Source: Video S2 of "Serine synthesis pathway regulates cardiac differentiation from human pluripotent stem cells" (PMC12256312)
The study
The authors differentiate human pluripotent stem cells toward cardiomyocytes as a monolayer (CHIR99021 and BMP4 on Day 0, the WNT inhibitor IWR-1 on Day 3) and test what the serine synthesis pathway does in this process, using NCT-503, a small-molecule inhibitor of the enzyme PHGDH.

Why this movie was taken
It shows a living culture on Day 9 of the protocol, after NCT-503 (5 µM) from Day 1 to Day 3; Video S1 is the matching control. The cells are human induced pluripotent stem cell derivatives, probably line 253G4. It is a single greyscale transmitted-light view with no fluorescent marker. 90 frames; frame interval, real duration and scale are not stated, and no clock or scale bar is visible.

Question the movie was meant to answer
What does the treated culture look like on Day 9, and does any part of it move by itself; if so, where, how much and with what timing?

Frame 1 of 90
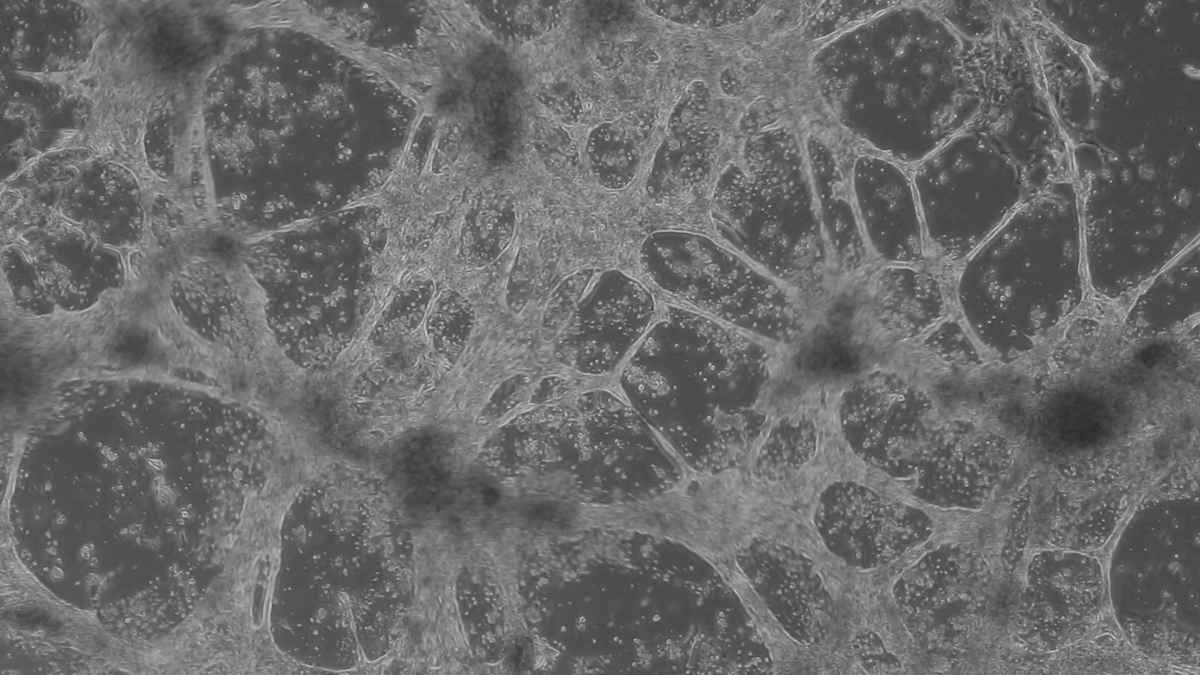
This culture began as a sheet of human pluripotent cells pushed toward mesoderm by CHIR99021 and BMP4, then toward heart by blocking WNT. In comparable protocols, cardiomyocytes assemble sarcomeres and start beating at about Days 7 to 10: each action potential raises calcium, myosin pulls on actin, and gap junctions pass excitation on, so connected cells shorten together. NCT-503 was given to inhibit PHGDH, which diverts a glycolytic intermediate into serine and, through it, into glycine, one-carbon units and nucleotides. The drug was present from Day 1 to Day 3, as mesoderm forms and is patterned, so any effect on Day 9 would be a lasting consequence.

The surviving cells now form a network rather than a closed sheet. Broad cell bands and narrow cords join at thick, light-blocking mounds where cells have piled up, and they enclose rounded gaps strewn with small bright bodies, probably dead or detached cells and debris. The straight cords and smoothly curved gap edges suggest that the tissue is under tension, perhaps having pulled back from poorly attached or dying areas. The companion movie, taken to be the vehicle control, shows a nearly closed sheet with thick ridges and only small gaps, but one field of each cannot tie the open layout to the drug. A single frame shows neither beating nor cell identity; the connected bands and mounds are where coordinated movement should be sought.

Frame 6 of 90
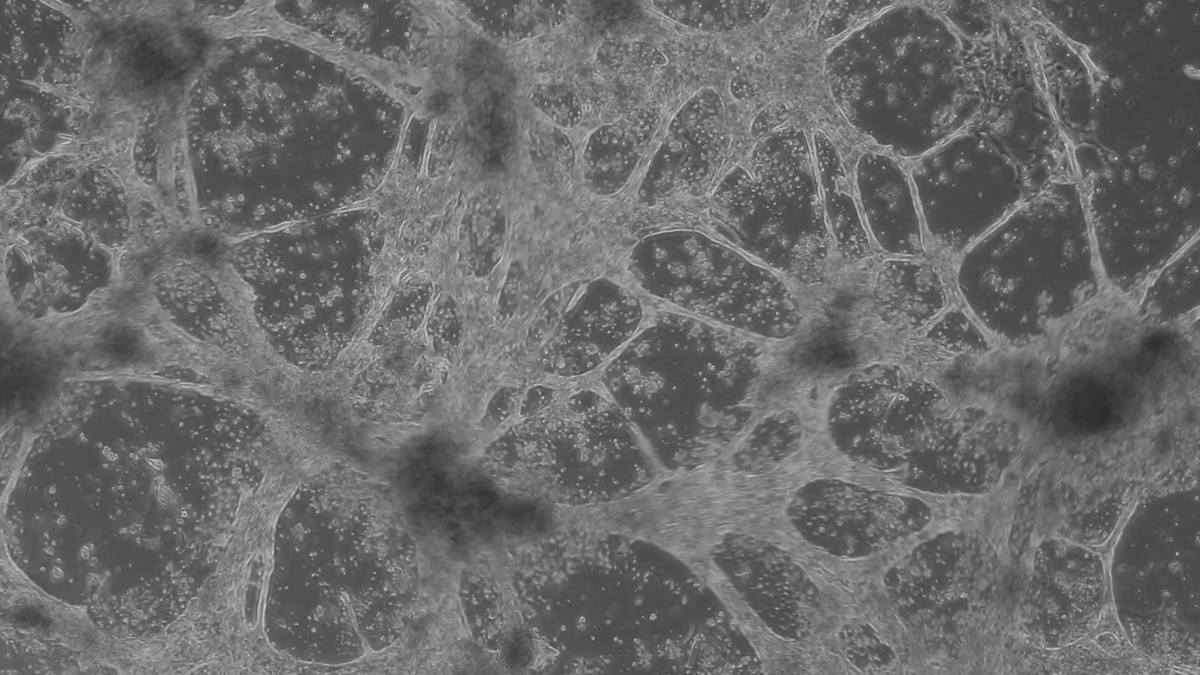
The network is contracting, and the pull converges on the thick mound in the lower centre. The mound compacts as its two ends draw together, shortening by about a sixth, and the broad band beside it is hauled inward. The band itself lengthens slightly as it slides, so it is being towed rather than shortening yet. The neighbouring rounded gap stretches into an ellipse and the cord ending on that band is dragged along. The mound at the far side shifts too, as do bands toward the opposite edge, while nearby debris and some cords barely move, which rules out a simple stage shift.

The bridge from the lower mound toward the opposite-side mounds was short as the movie opened and is now lengthening, so it is letting go, or being stretched, while the mound shortens.

Cells in the band streak lengthwise, so they move fast relative to the exposure. That speed, and so many cells moving together, fit electrically coupled cardiomyocytes shortening on a calcium rise better than slow migration or retraction. The lower mound shows one shortening phase, not yet a rhythm. Contractility evidently survived the NCT-503 exposure; whether it was weakened cannot be told from this movie.

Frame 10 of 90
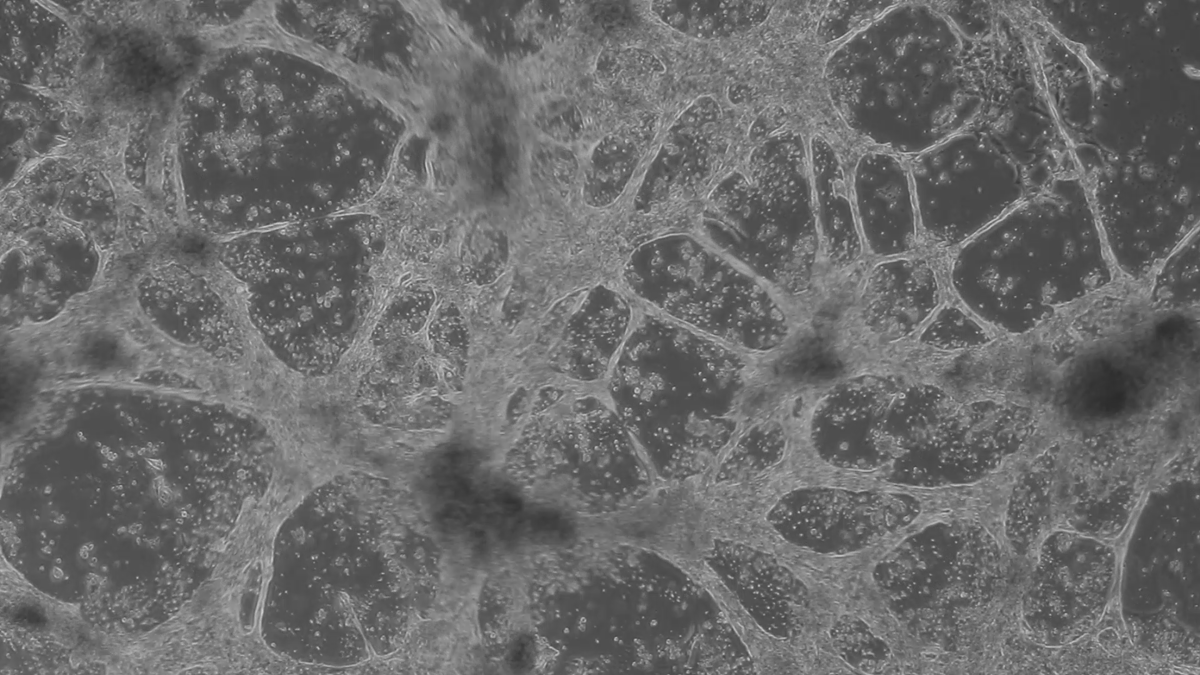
Shortening is passing from the lower central mound into its junction with the broad band. The mound's lobes are already close together and hardly gather further, whereas the junction tissue beside them shortens by about an eighth and the next stretch, into the band, by nearly a fifth, darkening as it bunches up. The mound is drawn bodily toward the band while the band's inward slide comes to a halt. The neighbouring gap is pulled longer and flatter, and the bridge on the mound's other side is stretched.

Farther along, the two mounds on the far side move apart, widening the gap between them, so the bridging tissue is being stretched. The outer mound is therefore probably pulled by another contractile region on its far side, where the tissue shortens slightly.

Timing also differs across the network: the outer far-side mound has slowed, while the mound at the top and its attached bands streak as they are drawn downward. The step from mound to junction favours excitation spreading along coupled cells, although separate pacemakers or mechanical lag could look alike over so short a stretch. No region has clearly completed a cycle, so a rhythm is still unproven.

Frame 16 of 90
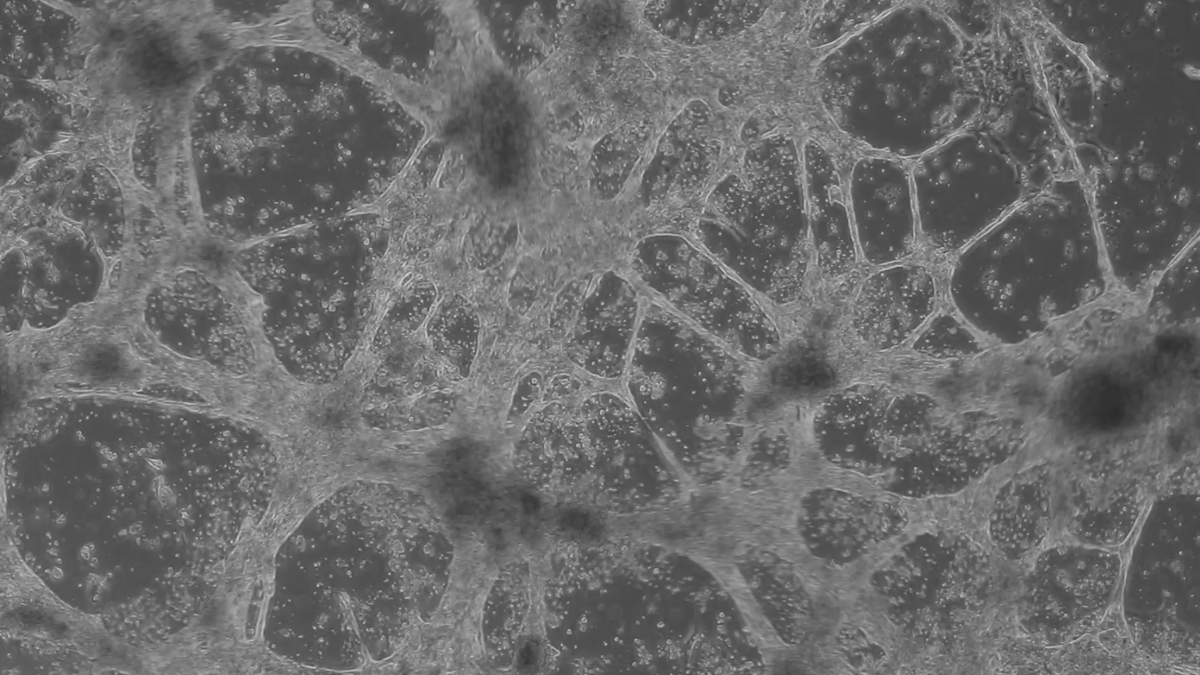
The lower central mound is relaxing while the band beside it takes over the shortening. The mound's bunched cells spread into separate lobes, lengthening it by about 15%, and the band, after hardly moving at first, slides back outward with gathering speed, its cells streaking lengthwise. This slide is not the band's own relaxation: the band shortens by about an eighth as it goes, and so does the tissue beyond it toward the inner far-side mound, by somewhat less. The band is thus probably carried outward by contraction in and beyond it as the mound lets go. The attached cord swings back and lengthens, and the flattened gap rounds up as its near edge leaves.

This reversal strengthens the case for a beat over migration or irreversible retraction. In cardiomyocytes, pumping calcium back into the sarcoplasmic reticulum and exporting it lets myosin release actin; stretched cords and pulling neighbours probably then draw the tissue out. Shortening has now stepped from mound to junction to band in one direction, as a conducted excitation would make it.

The upper mound has stopped sliding downward, turned back and condensed, so it is probably shortening too, while the opposite-side mounds begin to move inward. One contraction and relaxation of the mound are now visible; a rhythm still needs a second contraction.

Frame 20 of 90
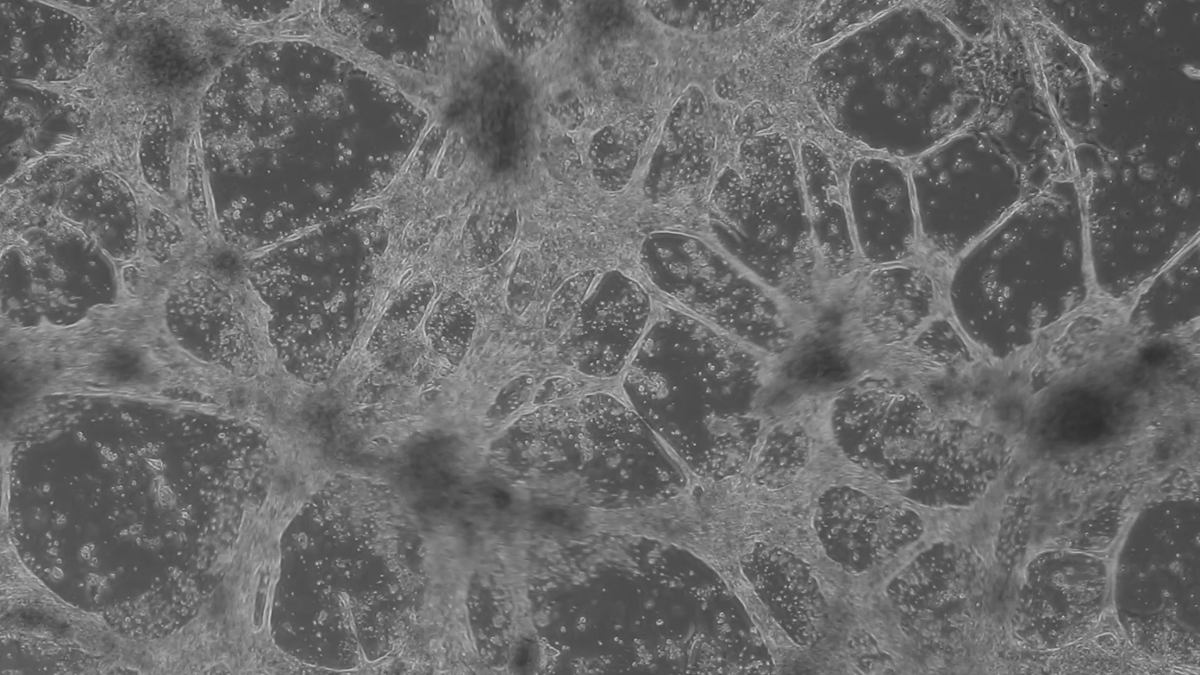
Contraction has moved on to the far side as the lower central region lets go. The two far-side mounds, earlier pulled apart, now draw together, and the bridge between them shortens by about a seventh. The small oval gap below them is squeezed steadily toward a slit, and cords attached to the outer mound are hauled along. Cells between them streak, so the movement is unfinished. Elastic recoil could start this return, but the sustained closing of the gap makes active shortening there likely.

On the opposite side, bands and small mounds move inward while the lower central mound slides toward them, away from its former contraction focus. The bridge between them also shortens by about a seventh and darkens, so a contracting neighbour helps draw the mound out. This bridge is again almost as short as when the movie opened, the first sign of a repeat.

Shortening has thus visited the mound, its junction, the band and the far-side bridge in turn along continuous tissue, each stretching its neighbours. A slowly conducted wave explains that graded order more simply than independent pacemakers do. Without calcium or voltage signals it remains an inference, because stretch in linked tissue also shifts the timing of movement.

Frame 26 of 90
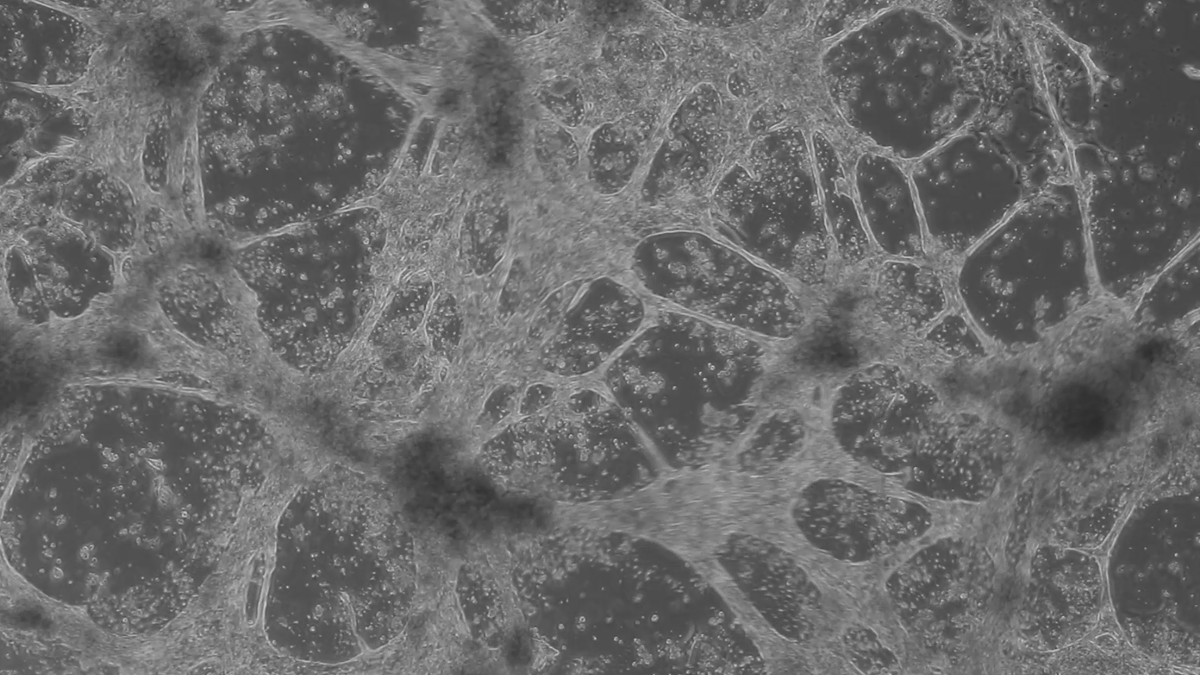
The lower central region is contracting for a second time. The mound first gathers its spread lobes into a compact mass, then the adjoining band slides toward it with increasing speed, its cells streaking lengthwise by the end. The band lengthens by about an eighth as it slides, so it is being towed and stretched before its own turn to shorten. It again drags its attached cord and draws the neighbouring gap into an ellipse. This repeats the first contraction's place, direction and deformation about 20 frames later. Recurrence makes spontaneous cardiomyocyte beating the best reading, with renewed electrical excitation probably triggering another calcium rise; one interval cannot establish regularity.

The bridge toward the opposite-side mounds reaches its shortest at about frame 22, before the mound does, so the beat seems to enter the mound from that side. A pacemaker in or near the bridge would do this, and so would a wave arriving from elsewhere. Meanwhile, the upper mound loosens into paler lobes and lengthens. The treated culture retains repeated contractility, but this movie alone says nothing about a change in rate or strength.

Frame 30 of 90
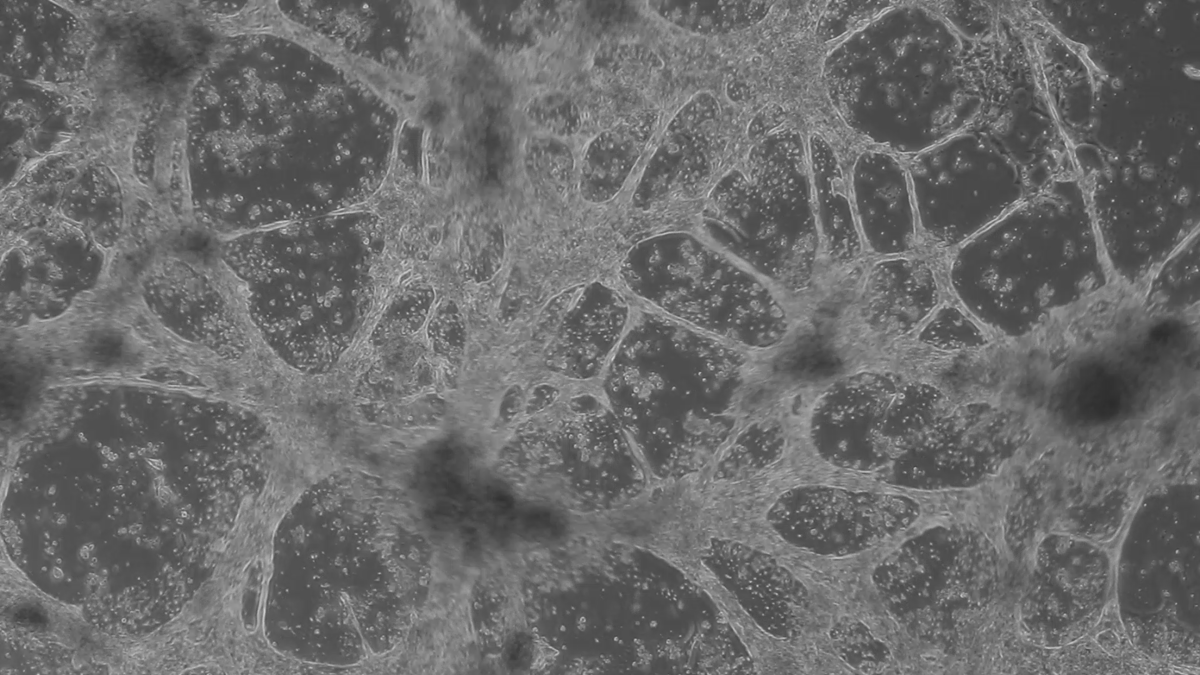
The second contraction deepens and moves along as the first did, from the lower central mound into its junction with the band. The mound itself hardly compacts further, while the junction and the near part of the band each shorten by nearly a fifth, and cells bunch and darken there. The near end of the oval gap is dragged inward faster than its far end, so the gap lengthens and flattens, as expected if shortening is strongest near the junction and the tissue beyond is mostly towed.

The opposite-side mounds meanwhile move outward, and the dark bridge between them and the lower central mound lengthens and pales. That bridge is therefore probably relaxing while its neighbour stretches it. The two far-side mounds separate again, the outer one moving away from the central pull, which supports another contractile source beyond it.

This matches the first beat about 20 frames later in both place and order, so a repeatable activation pattern is more likely than chance twitching. The band has just reached the end of its inward slide.

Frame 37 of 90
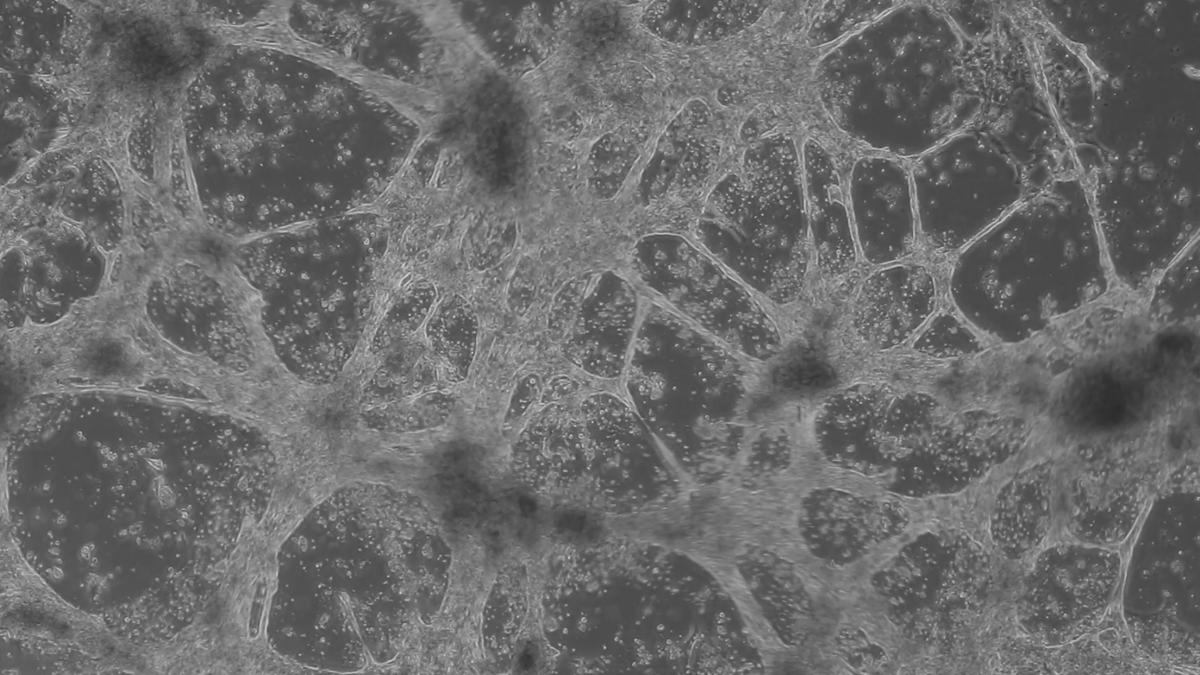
The lower central mound is releasing its second contraction while shortening passes into the band, much as in the first beat. The mound's bunched cells separate into lobes, and the band, after barely moving, slides outward faster, its cells streaking lengthwise. The band shortens by about 15% during this slide and the tissue beyond it shortens too, so the outward movement is again part of the beat travelling on, not the band going slack. The flattened gap ahead rounds up. The release comes about 20 frames after its predecessor, so contraction and release now share a similar interval. A steady rhythm with calcium rising and clearing each cycle fits this better than irregular twitching, though two cycles cannot establish regularity.

The cord tied to the band lengthens and thins as the band leaves. It is therefore being stretched here, and resists the movement rather than powering it; shortening tissue on the far side, with some recoil, probably does that.

The upper mound meanwhile gathers its pale lobes into a compact dark mass, and the slit beside it narrows, suggesting local shortening while the lower mound relaxes. The far-side mounds remain apart; their closing phase has not visibly returned.

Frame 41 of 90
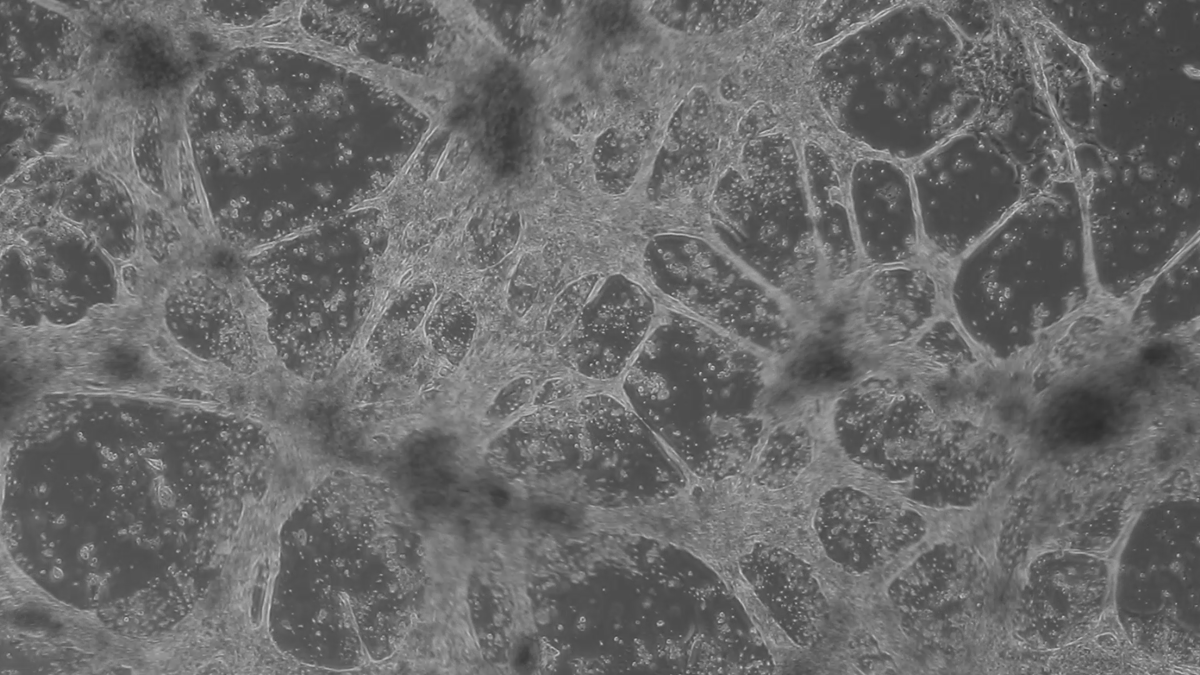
The far-side region is now contracting for a second time, so the closing phase missing at the last note has returned. The two far-side mounds draw together, and the small oval gap between their bands is squeezed almost to a slit. Both edges of the larger gap beside it move inward, which fits active shortening in this region better than one-sided towing. The gap begins closing while the lower band is still sliding outward, so the far side probably helps pull that band back. The band then sharpens as it slows and re-lengthens, while cells around both far-side mounds still streak.

On the opposite side, small mounds again move inward as the lower central mound slides toward them and their bridge darkens. The sites have now repeated in the same order, about 20 frames apart. Because shortening reached the far side only after passing through the mound, junction and band, a slowly conducted wave fits better than pacemakers of unrelated rhythm, although two cycles and no electrical signal leave entrained pacemakers possible.

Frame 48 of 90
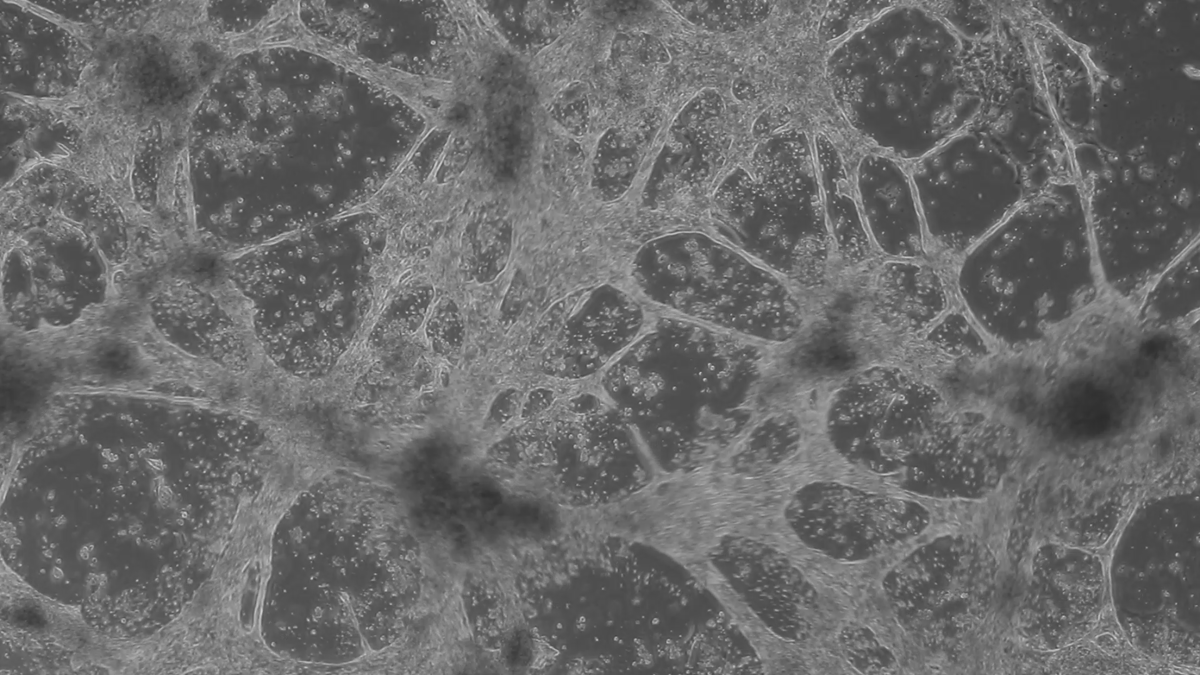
The lower central region is contracting for a third time. Its mound gathers its lobes into a compact mass, then the adjoining band accelerates inward, stretched by about an eighth with its cells streaking lengthwise, and the gap ahead is drawn into an ellipse. Comparable stages have now come about 20 frames apart twice in succession, so a regular source driving repeated calcium rises fits better than occasional twitching. The bridge toward the opposite-side mounds was again shortest just before the mound compacted, so the beat probably enters the mound from there.

The attached cord shortens as the band approaches, having lengthened during release, so it seems to carry load passively. Its upper part fades by the end, either because it slackens or because it bends out of focus; its reappearance would rule out a break.

The upper mound pales again and the small opposite-side mounds end up moving outward as their bridge starts to lengthen. This preserved order strengthens the case for conduction delay, without excluding entrained pacemakers. The band is still moving, so this beat has not peaked.

